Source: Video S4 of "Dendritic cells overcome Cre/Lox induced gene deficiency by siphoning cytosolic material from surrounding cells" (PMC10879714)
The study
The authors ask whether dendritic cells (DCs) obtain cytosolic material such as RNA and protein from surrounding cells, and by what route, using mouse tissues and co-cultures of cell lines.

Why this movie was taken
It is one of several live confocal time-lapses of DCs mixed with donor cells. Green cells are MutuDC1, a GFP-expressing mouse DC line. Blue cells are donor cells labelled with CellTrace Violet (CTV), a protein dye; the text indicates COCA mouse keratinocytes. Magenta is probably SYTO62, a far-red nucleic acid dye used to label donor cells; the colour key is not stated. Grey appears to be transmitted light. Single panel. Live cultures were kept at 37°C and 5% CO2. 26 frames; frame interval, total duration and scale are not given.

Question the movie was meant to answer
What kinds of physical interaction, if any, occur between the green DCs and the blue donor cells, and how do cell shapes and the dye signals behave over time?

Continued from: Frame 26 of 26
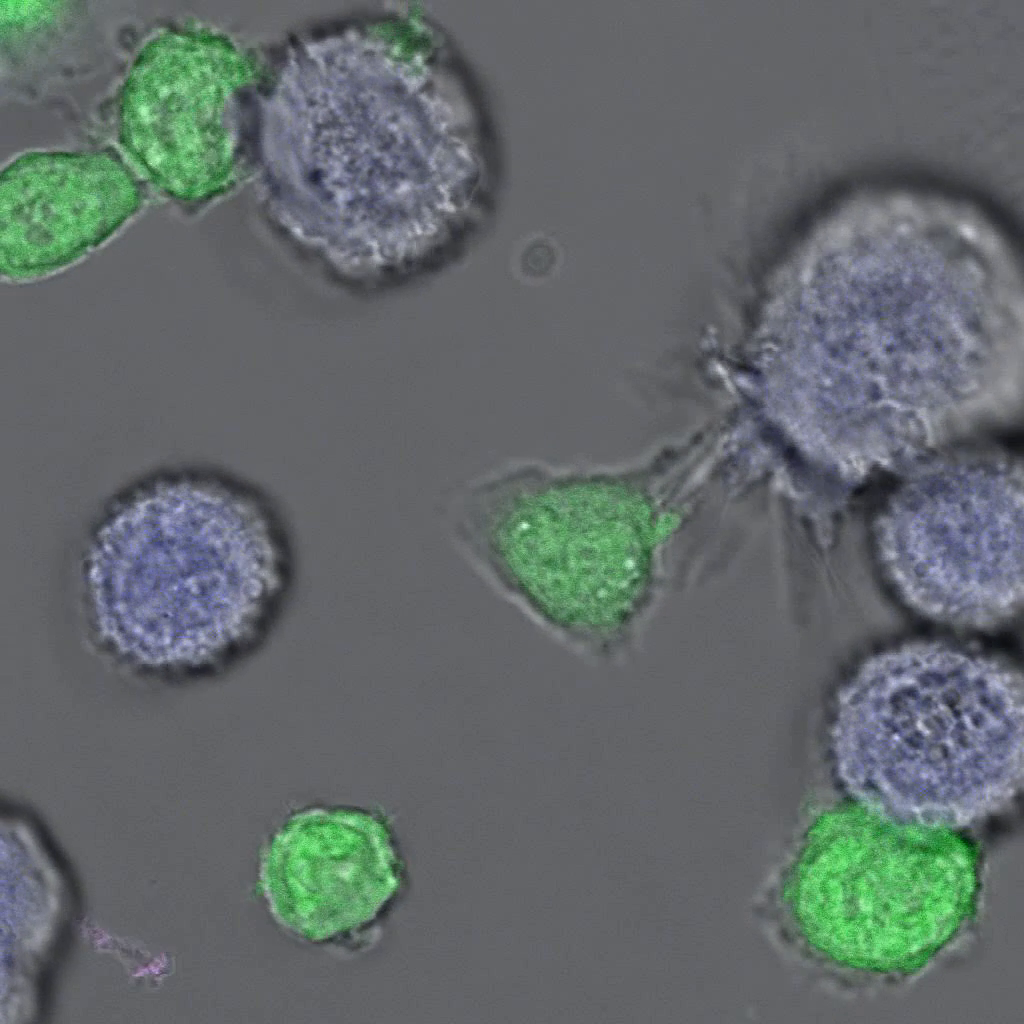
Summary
MutuDC1 dendritic cells probe donor keratinocytes through two kinds of contact: thin protrusions across a gap and broad, deformable junctions. Times are frame numbers because the interval is unknown. The free dendritic cell has a strand toward the large keratinocyte from frame 1, with GFP in its near third. GFP drains from it by frame 4, returns in frames 5–8, nearly spans the gap in frame 9 and shrinks to a stub in frame 10. The cell then forms a ragged arm in frame 12, a bulb in frame 16, almost nothing in frame 18, a thin process in frames 20–22 and a short wedge to frame 26. Actin assembly and cortical contraction probably drive these cycles, while GFP-poor strands persist alongside.

The indented dendritic cell receives a CTV-filled keratinocyte knob in frame 1. The knob deepens by frame 3, flattens by frame 12, returns in frame 13, forms a wedge by frame 16 and recedes by frame 20. The paired dendritic cell hollows against its keratinocyte in frame 10, refills, hollows again from frame 18, and lays a GFP-filled finger on the keratinocyte in frames 21–23.

All labels fade. The probable SYTO62 puncta lose about 40% of their brightness per frame and are undetectable by frame 7. CTV in the donors falls by roughly three quarters to four fifths and GFP in the dendritic cells by about 30–60% by frame 26, most likely through bleaching, since the empty background stays constant.

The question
The movie answers the question partly. It clearly shows repeated reach and withdrawal (frames 1–26), a donor process indenting a dendritic cell (frames 1–9 and 13–16), and a junction that changes shape (frames 10 and 18–26). Strands span much of the gap throughout; their near part is dendritic cell, but their far part and any internal continuity are unresolved. Donor cells also change shape: the isolated keratinocyte rounds up by about frame 12, and the paired one draws in a stalked bleb that persists as a dome. GFP stays mainly in dendritic cells, apart from a patch on one keratinocyte, and CTV stays in donors. No CTV piece separates inside a dendritic cell, so transfer is not shown. This is a weak negative: fading of CTV and early loss of SYTO62 would hide small, late or out-of-plane uptake.

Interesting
1. A GFP-bearing patch stays on the paired keratinocyte throughout, spreading and condensing. Relative to the GFP of the dendritic cell beside it, its in-plane signal rises severalfold by frames 13–16 and then falls, so it grows, moves or comes into focus. It could be a dendritic cell fragment, a thin process from a cell above the plane or reverse transfer. I am confident it persists, but not of its origin. Membrane-labelled dendritic cells, z-stacks and surface-versus-internal staining would test this.

2. The free dendritic cell retracts its GFP-filled process while neighbouring GFP-poor strands persist. Cytoplasm may enter only wider protrusions, leaving fine tethers to hold the contact. I am fairly sure of the cycles and unsure of the tethers. Distinct membrane labels on each cell, actin imaging, and Arp2/3, formin or myosin inhibition would help. In a companion movie of the same study, GFP-filled dendrites visibly reach a CTV-labelled cell's edge, so fuller contact than seen here is possible.

3. The keratinocyte touching the indented dendritic cell keeps a cluster of CTV-poor spaces that look rounder and clearer by frame 26. They could be vacuoles from stress or macropinocytosis; this is tentative because focus may contribute. Dextran uptake, lysosomal and viability dyes, and donor-only cultures would test whether dendritic cell contact matters.

